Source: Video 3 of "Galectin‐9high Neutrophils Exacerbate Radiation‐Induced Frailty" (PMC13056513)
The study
The authors give mice a single 60 Gy X-ray dose to the skin of the back, with the rest of the body shielded, and study the neutrophils, bone marrow, spleen and distant organs afterwards. One neutrophil population they follow carries high levels of the protein galectin-9 (GAL-9 high).

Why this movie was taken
It is one of three live-imaging movies of flow-sorted bone marrow macrophages cultured with circulating neutrophils, in different sham and irradiated combinations. From the order in the text, this one is probably GAL-9 high neutrophils with macrophages both from mice 80 days after irradiation; the caption does not say so, and the macrophages could instead be from sham mice. Neutrophils were labelled with the green dye DiO before mixing; macrophages are not described as labelled. The grey background appears to be transmitted light. Single panel, 20 frames, SpinSR confocal live-cell workstation. The co-culture lasted 72 h; no clock or scale bar is visible, and the frame interval is not given.

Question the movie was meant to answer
Do the macrophages take up the green-labelled neutrophils, and how does the green-labelled area change over time?

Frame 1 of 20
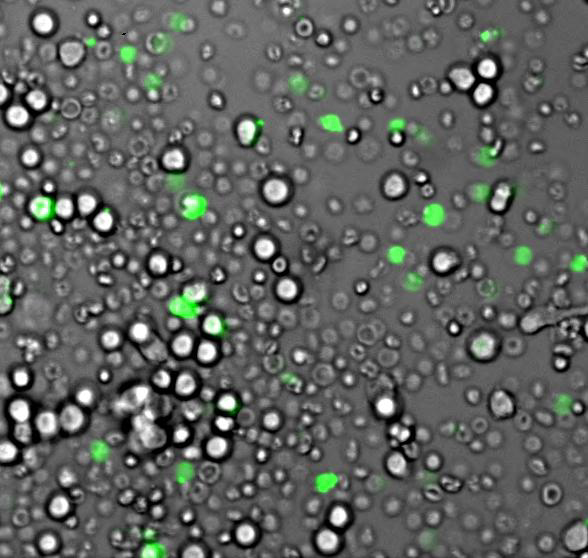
This co-culture tests whether bone marrow macrophages clear neutrophils. In marrow, resident macrophages normally remove aged neutrophils by efferocytosis: a dying neutrophil exposes "eat-me" signals such as phosphatidylserine, the macrophage wraps membrane around it, and the phagosome fuses with lysosomes that digest it. Here the neutrophils, probably GAL-9 high cells from irradiated mice, carry DiO, a lipophilic dye that stays with their membranes, so an engulfed neutrophil should bring its label inside an unlabelled cell and then fade or fragment. The open question is whether these neutrophils are eaten or persist.

At the start, most labelled neutrophils are still separate, compact bodies scattered among unlabelled cells, some bright and others faint because they lie out of focus. The large, refractile, unlabelled cells are probably macrophages; most are rounded, some are clustered, and only a few are elongated, as if adhering and spreading. The many small, dim bodies may be red cells, unlabelled leukocytes or debris. Several large cells already carry DiO as a crescent or patch, and one labelled neutrophil is pressed against a refractile cell near the cluster. That fits contact or early uptake, but overlap in depth, dye transfer, or labelling of the large cell itself would look similar, so engulfment is not yet established.

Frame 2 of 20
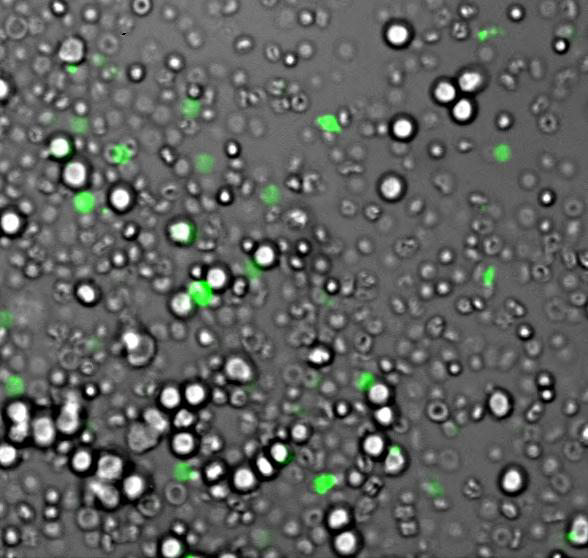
The co-culture is still mostly at the encounter stage: macrophages and neutrophils are touching, but uptake is not yet shown. Many cells have changed position since the first frame, so most are probably only loosely settled and carried by drift or convection, and few can be followed individually. A minority hold their place and are probably adherent, including two irregular DiO-bright neutrophils and a few large cells, while the cluster of three large cells shifts as a unit, suggesting they stick to one another.

One bright, rounded neutrophil now sits wedged between two large refractile cells, probably macrophages. Its compact DiO outline looks intact, which fits tethering more than engulfment. Other large cells carry DiO at their rims or as small patches, compatible with nibbled membrane, partial uptake or overlap.

Fewer bright neutrophils remain on the sparser side of the field, but cells leaving the view or focal plane could explain that, so this loss is not evidence of clearance.

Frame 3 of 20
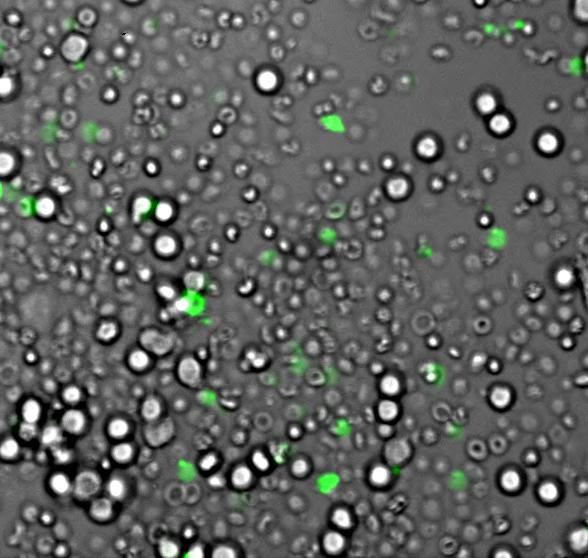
The bright neutrophil wedged between large cells is probably still in their company, and its contact is now closer, though uptake remains unproven. Its DiO patch has gone from smooth and round to angular with a small dark spot, a refractile cell overlaps its edge, and a small labelled fragment lies beside it. That would fit a macrophage beginning to wrap or nibble a neutrophil that is breaking up, but the neighbours have rearranged, so a neutrophil changing shape or rolling in depth could look the same. No closed macrophage outline surrounds the label.

The two irregular DiO-bright neutrophils again hold position, size and brightness, consistent with adherent cells that have not been cleared. Farther off, a labelled streak shows wider-spaced spots, but it was already beaded in the earlier frames, so this is probably a loose string of labelled debris turning or drifting rather than a cell newly breaking up.

The three-cell cluster no longer holds together: only two cells remain paired, so my suggestion that they adhered to one another is weakened. Most other cells still drift, so fading or missing label cannot yet count as clearance.

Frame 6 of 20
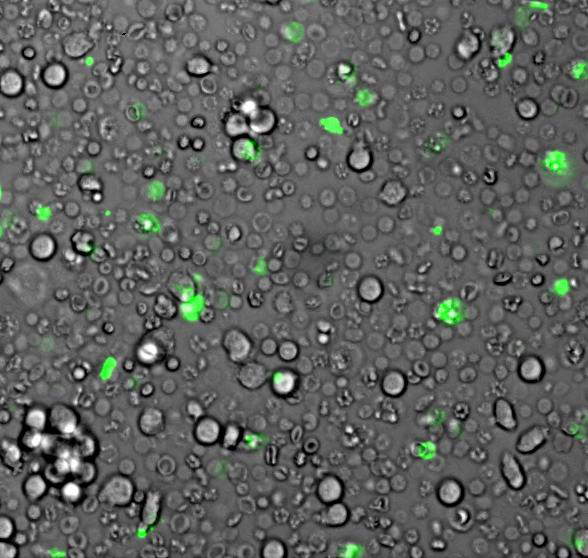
The macrophage–neutrophil contact near the middle of the co-culture has persisted, which favours real adhesion over chance collision. The DiO-bright neutrophil has stayed put while its unlabelled neighbours rearranged, and a large cell's outline now overlaps part of the label, with bright material left outside. This could be partial wrapping or nibbling, but not proven engulfment, since the outline is not closed around the main body.

The two irregular neutrophils now differ: one is unchanged and bright, so not cleared; the other held until the preceding frame, then vanished in one step. With large unlabelled cells now at its site, detachment seems likelier than digestion.

Two broad, speckled DiO-positive cells have appeared farther out. They could be macrophages holding neutrophil fragments, or blebbing or clumped neutrophils; their arrival was not tracked. The sharper focal plane also shows dimpled and crenated small bodies, supporting many as red cells, and makes any gain in labelled area unreliable. The large-cell aggregate persists, probably through adhesion.

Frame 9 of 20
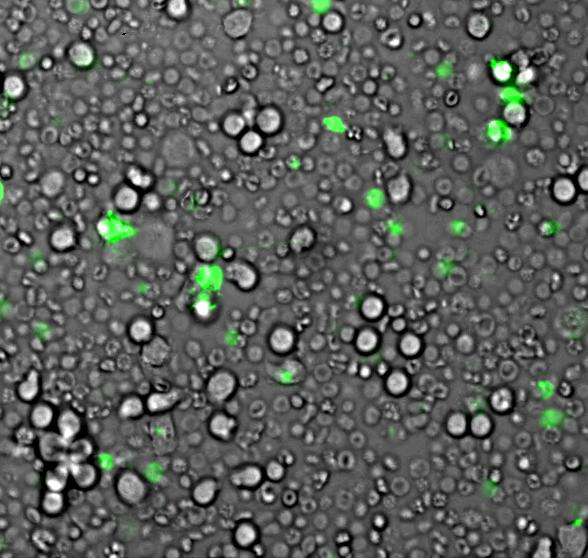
The macrophage–neutrophil contact near the middle holds as a stable doublet, but its DiO-bright body is not being cleared. The two cells drift and turn together, so they are probably bound. The bright body stays at least as large and intense as before, and beside it the partner carries its own scattered DiO patches. Separate bodies make my earlier partial-wrapping reading less likely. The partner may be a macrophage that has nibbled labelled membrane or taken up fragments, but a second, degenerating neutrophil would look similar.

Elsewhere, a large cell in the small cluster loses its DiO patch in a single step, which suggests a neutrophil that had been overlapping or loosely attached rather than digestion. The remaining irregular neutrophil still persists in place. A new group of refractile cells, which moved in from the edge of the view, has DiO along its rims and between its cells, consistent with neutrophil–macrophage aggregation, though internal label is not resolved.

Label first rose, from about 2.2 to 3.4% of the field, then fell to 2.4%. The rise came at the sharpest focus and the fall as focus moved back, and labelled cells also came and went, so neither measures uptake or clearance.

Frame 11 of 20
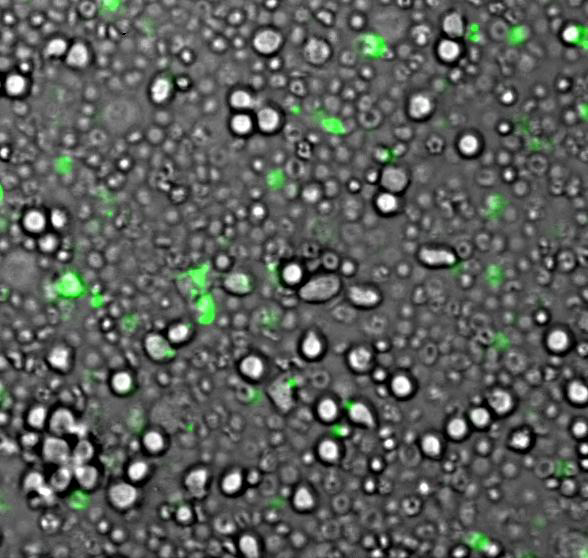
The clearest interaction now looks like labelled material attached to a thin, spread cell, rather than a rounded macrophage digesting a neutrophil. In the persistent central contact, the DiO-positive bodies change from compact to elongated and angular, and a flattened outline becomes visible between two bright patches. The spread cell could be an adherent macrophage with neutrophil material on its edges, or a damaged neutrophil flattening out; this weakens my stable-doublet picture without proving uptake.

A better uptake candidate is a large, flat cell just below the centre: its compact DiO spot lies within the outline for two frames, then what is probably the same cell carries it near the edge. A phagosome could do that, but so could surface-bound debris. A similar flat cell nearby has a spot inside its outline, then beside it, so there overlap is likelier.

The stationary irregular neutrophil remains bright and uncleared. The DiO-rimmed group farther out has gone within one frame, so its durability cannot be judged.

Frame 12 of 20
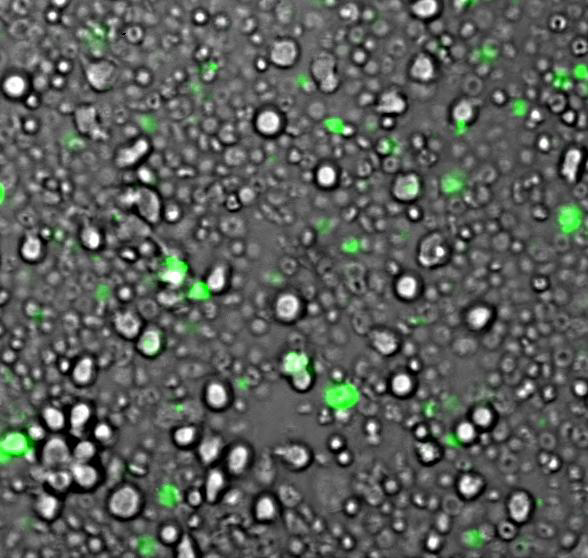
The labelled material in the long-lived central contact is consolidating, not disappearing. Its stretched, angular pieces are now two compact, DiO-bright bodies: one overlaps a refractile core, and the other is wedge-shaped and touches an unlabelled cell. The flattened outline between them is no longer distinct. A spread cell may have retracted and rounded up, or loosely attached neutrophil material may have swung into a new arrangement; neither amounts to digestion, and my reading of a thin, spread cell is now less secure.

The flat uptake candidate below the centre cannot be followed, so retention of its DiO spot remains untested. A few refractile cells now show label within their outlines, including one in a touching pair. These could be macrophages with ingested material, but overlap or faintly labelled neutrophils would look the same.

The unlabelled aggregate persists but has opened up, and a bright labelled body has appeared beside it without visible entry. The stationary irregular neutrophil stays bright, again arguing against its clearance.

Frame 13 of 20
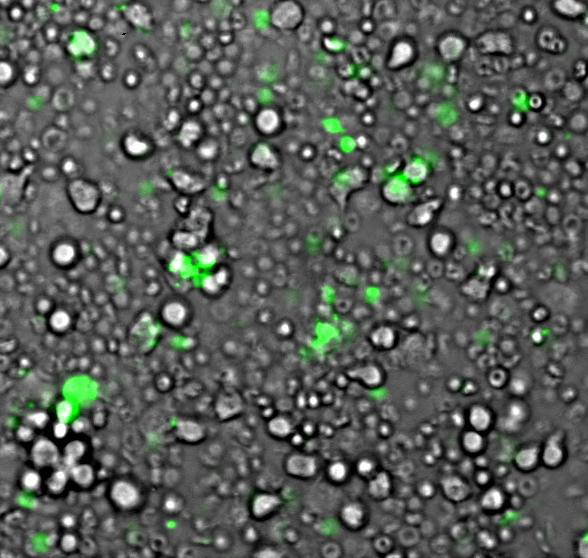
The long-lived contact has become a multicellular clump, and its labelled material is still not being cleared. The two compact DiO-bright bodies of the last frame are now an irregular, equally bright mass filling the gaps between several refractile cells. Label between cells rather than inside one suggests neutrophil membrane acting as a sticky bridge, perhaps from damaged cells, though macrophages could be nibbling at it from several sides.

The unlabelled aggregate keeps its rosette arrangement, so its cells probably adhere. Two touching DiO-bright bodies now sit at its edge, one large and smooth, the other overlapping a refractile core; they may have drifted in or include the earlier neighbour, and neither has entered.

The labelled cell of the touching pair cannot be followed securely: a mottled cell near its site carries DiO mainly along one side, so retained internal label is unproven. A separate pair with labelled rims has appeared, and the stationary irregular neutrophil remains bright. The apparent gain in label probably reflects arrivals and clumping.

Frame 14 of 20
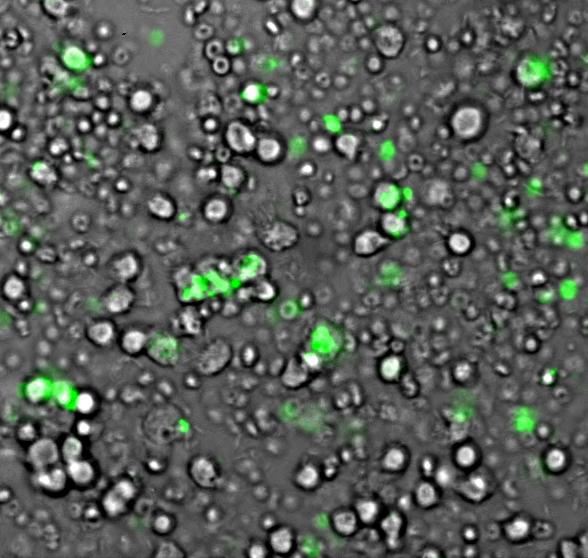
The long-lived clump is spreading out without clearing its neutrophil material. Its DiO-bright mass now forms a chain of patches along an elongated cell aggregate, ending in a rounded labelled cell. Sticky membrane or debris from damaged neutrophils probably bridges the cells, since most label still follows the aggregate rather than a single closed phagosome.

A better uptake candidate is the mottled cell nearby. If it is the same cell as before, its DiO has gone from mainly one side to speckles across its body, as expected if a macrophage held several neutrophil fragments. Rotation, surface fragments or a degenerating neutrophil would look similar.

Beside the unlabelled rosette, the two labelled bodies now line up with a refractile cell and remain outside. The one I called large and smooth now shows a refractile core and labelled rim, so its earlier size was probably defocus.

The stationary neutrophil seen since the start keeps its size and nearly all its brightness, now with a large unlabelled cell close beside it. A second DiO-bright body, an irregular mass in the last frame, has drawn together nearer the clump. It covers about two and a half times that neutrophil's area, so it may be several neutrophils or a macrophage carrying their label.

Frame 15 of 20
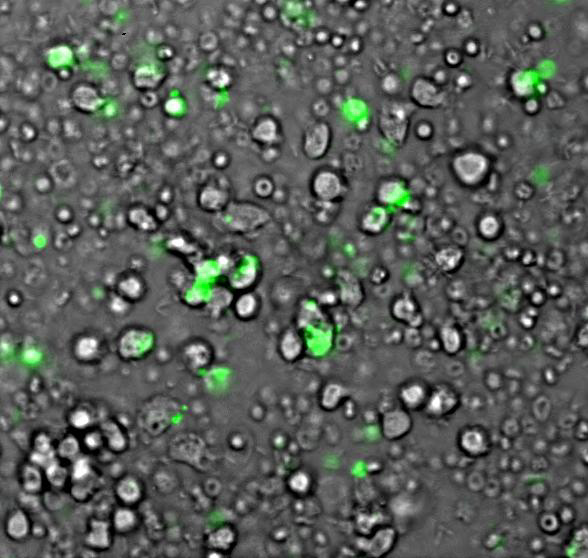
Contact and aggregation still dominate over clearance. The best evidence for a macrophage handling neutrophil material now comes from a large, flat cell near the unlabelled rosette. It keeps its place, as an adherent, spread macrophage would, and the single DiO-bright spot at its margin is now two pieces, one just beyond its edge. The macrophage may be nibbling at bound debris, or the debris may simply have broken apart or turned; neither piece is clearly internal.

The mottled candidate, if it is the same cell, again carries DiO mainly along one side. Rotation or focus may therefore explain its earlier speckles, which weakens my reading of several ingested fragments.

The long-lived clump has folded from a chain into a more compact group, with bright label still between its cells. The rosette has gained unlabelled cells, but the labelled bodies beside it have left their positions without visible entry.

The stationary neutrophil present since the start has gone in one step, after holding the same size and brightness until the preceding frame; detachment is likelier than digestion. The second, larger DiO-bright body stays where it was, now abutting a mottled cell with a second labelled patch at its far end. That fits tight contact or partial wrapping but not digestion. A few thin, rod-shaped bodies lie in the gaps between cells; they could be bacteria or fibrous debris.

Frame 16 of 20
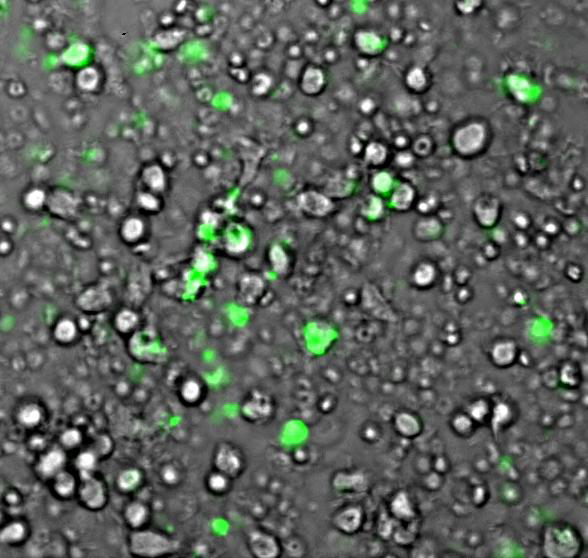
The second stationary DiO-bright body has outlasted its partners, so its apparent capture was only contact. The mottled cell and refractile neighbour that pressed against it are gone, while the body remains in place, angular, about the same size and at least as bright, with no sign that labelled material was removed. I should withdraw my suggestion of tight contact or partial wrapping there. It is probably stuck to the dish, with loosely held cells brushing past. It is still far larger than the neutrophil that held its place from the start, so it need not be a single neutrophil.

The long-lived clump has unfolded again into a chain, with bright label still running along and between its cells. This repeated folding fits flexible, sticky bridges of neutrophil membrane rather than digestion. Its rounded member keeps a labelled crescent around a refractile core.

The mottled candidate, if it is the same cell, is now tapered, with DiO in a band beside a dark, vacuole-like spot. A macrophage holding ingested material could look like this, but so could a degenerating neutrophil. Near the rosette, the flat cell's outline has faded while a DiO spot remains at its site, favouring surface-bound debris.

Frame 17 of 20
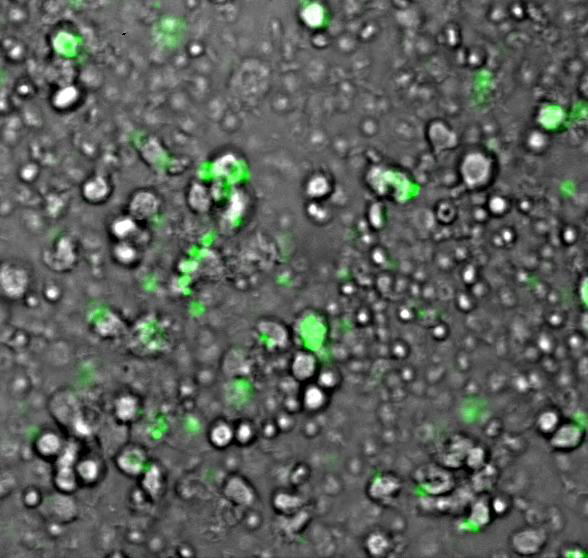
The labelled clump is splitting rather than being digested. Its refractile cells have gathered into a compact knot, with DiO still at their edges and junctions, while a separate string of small, bright beads now lies below it along a grainy, flattened patch. The beads probably come from a damaged neutrophil breaking into membrane-bound fragments, either still joined by thin membrane or stuck along the edge of a spread cell. They are about the size a macrophage could nibble, but they lie in the open.

The mottled candidate, if it is the same cell, again has speckled DiO over its body, now with a ragged outline and no distinct vacuole-like spot. That fits a degenerating neutrophil at least as well as a macrophage holding fragments.

The second stationary DiO-bright body remains bright while new unlabelled neighbours press in. Beside it, a large cell shows two compact DiO spots within its outline, a fresh uptake candidate, although surface-bound fragments would look the same.

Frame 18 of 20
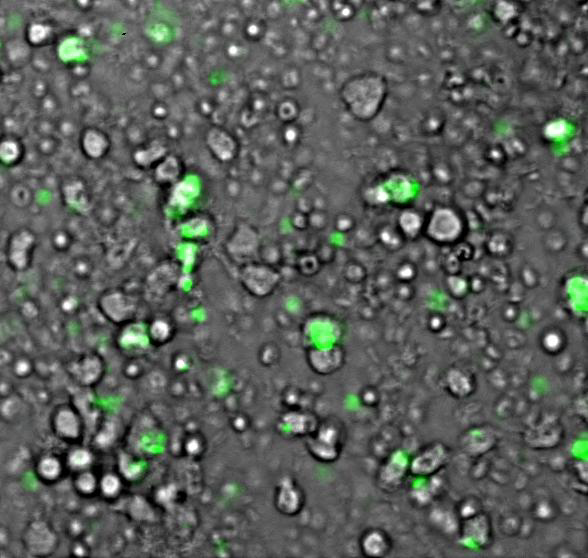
The labelled material is regrouping, not being cleared, so my reading that the clump was splitting was premature. The compact knot has opened, and its DiO-bright members now line up with the former bead string in one chain, in which thicker labelled bodies have replaced most of the small beads. Sticky membrane from damaged neutrophils probably lets these pieces part and rejoin. The lone fragment just beyond the chain has not moved, so it is probably stuck to the dish or to a thin, spread cell.

A tapered, unlabelled cell beside the chain now has a thin process pointing toward it. This could be a macrophage probing the material, or a trailing fibre; it carries no visible DiO.

The two-spot uptake candidate is gone from its place. At the mottled candidate's site, probably the same cell now carries a broad DiO band within its outline and touches a refractile cell. Near the rosette, where the flat cell lay, several DiO patches overlap one side of a large cell. Both could be macrophages collecting neutrophil membrane, or labelled debris stuck to their surfaces. The second stationary body stays bright but looks rounder, with a pale, unlabelled rim and a large cell flattened against it. A label-filled core inside a paler outline could be a neutrophil held within a macrophage, or simply a swollen neutrophil.

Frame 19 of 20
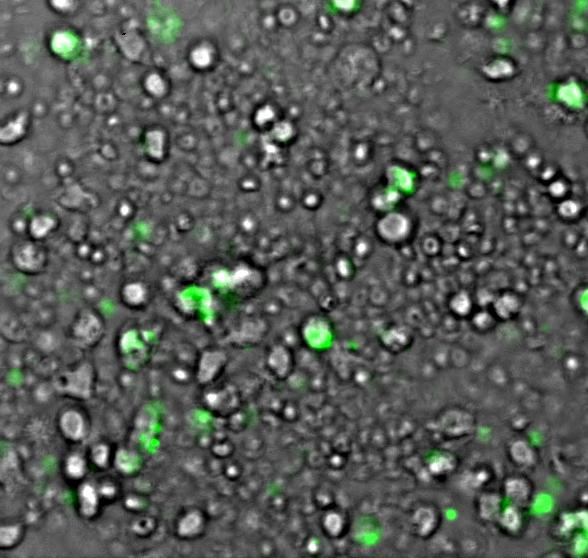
The second stationary body has again outlasted its partner, so the close contact of the last frame did not lead to engulfment of it. The large cell flattened against it has gone, leaving a rounder body with DiO filling most of its outline. Its labelled area and total label are about a quarter to a third lower than in the last frame, the first clear drop there. That could mean it lost membrane to the departing cell, rounded up, or tilted out of focus; most of the label is still present.

The long-lived chain has collapsed into a compact group: a bent, DiO-bright mass and a smaller labelled body against a refractile cell. This again fits sticky neutrophil material regrouping. The cell with the thin process cannot be followed, so probing remains untested.

The better uptake candidate lies near that group. A labelled cell, probably the mottled candidate, has kept its place while its refractile neighbour left, and now shows several separate DiO patches within and along one rounded outline. It could be a macrophage holding fragments, but a blebbing neutrophil would look similar. Beside the rosette, labelled beads lie in the open, suggesting fragmentation without clearance.

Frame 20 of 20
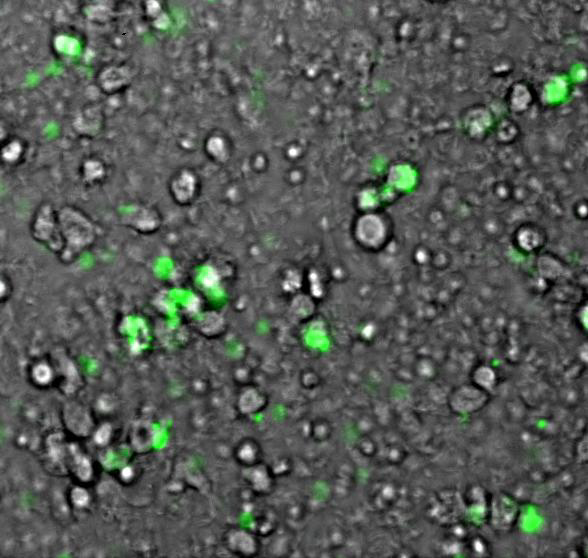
The co-culture ends with neutrophil material still bright and largely uncleared: label covers about 3.6% of the field, against 2.6% at the start. Near the chain-turned-clump, the uptake candidate stays in place, but its DiO patches now curve around a darker, unlabelled interior. The label at its site has grown as it was watched, as if a macrophage were accumulating neutrophil membrane; label at the periphery fits surface binding or a degenerating neutrophil better than digested cargo, although fragments around a vacuole remain possible.

The clump keeps its bent, DiO-bright mass and has gained a rounded labelled neighbour and an unlabelled cell at its edge, so adhesion still outpaces any visible removal. Beside the rosette, the open beads have given way to a compact labelled mass against a large cell with a dark centre. This may be a macrophage binding debris, but the label lies outside its outline.

The second stationary body is irregular again and no dimmer than in the last frame, so its rounding was not a steady progression toward death. The gaps between cells now look granular, which could be cell debris, settled material or bacteria. Contact is common but complete engulfment is never shown; that fits poor clearance without proving it, since arrivals and focus also alter labelled area.

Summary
Marrow macrophages normally clear ageing neutrophils by binding eat-me signals, engulfing the cell and digesting it in lysosomes; DiO should then move inside an unlabelled cell and fade. No clock is shown, so times are frame numbers. In frame 1, most labelled neutrophils are separate and compact among rounded, probably macrophage, cells. A central contact persists from the first frames, and from frame 13 its label lies between refractile cells in a clump that opens, beads and regroups (frames 14–20), probably through sticky membrane from damaged neutrophils. Digestion is not visible.

Two labelled bodies hold their place for long periods. One compact neutrophil keeps its size and nearly all its brightness through frame 14 and is gone at 15, which suggests detachment. A second body, from frame 13 to the end, covers two to three times that area and at times has a pale rim, so it could be several neutrophils, a swollen one, or a macrophage carrying label.

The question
The movie answers partly. Contact is clear, but no neutrophil is followed from outside to inside a macrophage and then to loss of label. The best candidates are a flat cell with a spot inside its outline (frames 9–11), a mottled cell whose site gains label over frames 11–20, and the pale-rimmed body (frame 18). All could instead carry surface membrane; DiO can also pass between co-cultured cells (PMC4175751), and the related dye DiI persists in dead ones (PMC10353338).

Labelled area is 2.6% of the field in frame 1, about 1.7% in frames 2–5, 3.4% in frame 8 (a focus change), 2.2% in frame 10, 4.3% in frame 16 and 3.6% in frame 20. It does not fall overall. In the paper's two companion movies it falls by more than 80%, from 3.3 to 0.4% and from 2.2 to 0.3%. Label therefore persists in this co-culture when it is lost in the others, which fits inefficient clearance here. Each is one drifting field, however, the cell sources of each movie were not confirmed, and loss could be detachment rather than uptake, so this alone cannot show an irradiation defect.

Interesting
1. Labelled material collects at cell junctions and as open beads (frames 13, 17, 20). Damaged neutrophils may release adhesive membrane or extracellular DNA that resists uptake. Fragmentation is moderately likely; DNA is a guess. Test with a cell-impermeant DNA dye, annexin V and DNase.

2. Late in the movie many large cells turn from smooth and refractile to duller and granular, a few fine rods appear between cells (frames 14–18), and the gaps look granular by frame 20. Both companions also dull and show clearer rods, and one ends with a dense, fine-textured background. The shared dulling argues against an effect specific to this combination. The rods resemble bacteria, which would activate or kill macrophages and compete for uptake; fibrous debris is the alternative. The identity is uncertain, and focus adds to the dulling. Test with Gram or DNA stain, culture of the medium, viability dye and macrophage-only wells.

3. An unlabelled rosette keeps its place (frames 6–13), then rearranges and loosens, with a smaller aggregate at frame 20. It could be macrophage self-adhesion or a remnant erythroblastic island, a macrophage ringed by red-cell precursors. Adhesion is likely, identity very uncertain. Test with F4/80, Ter119 and CD71 staining, and integrin blockade.

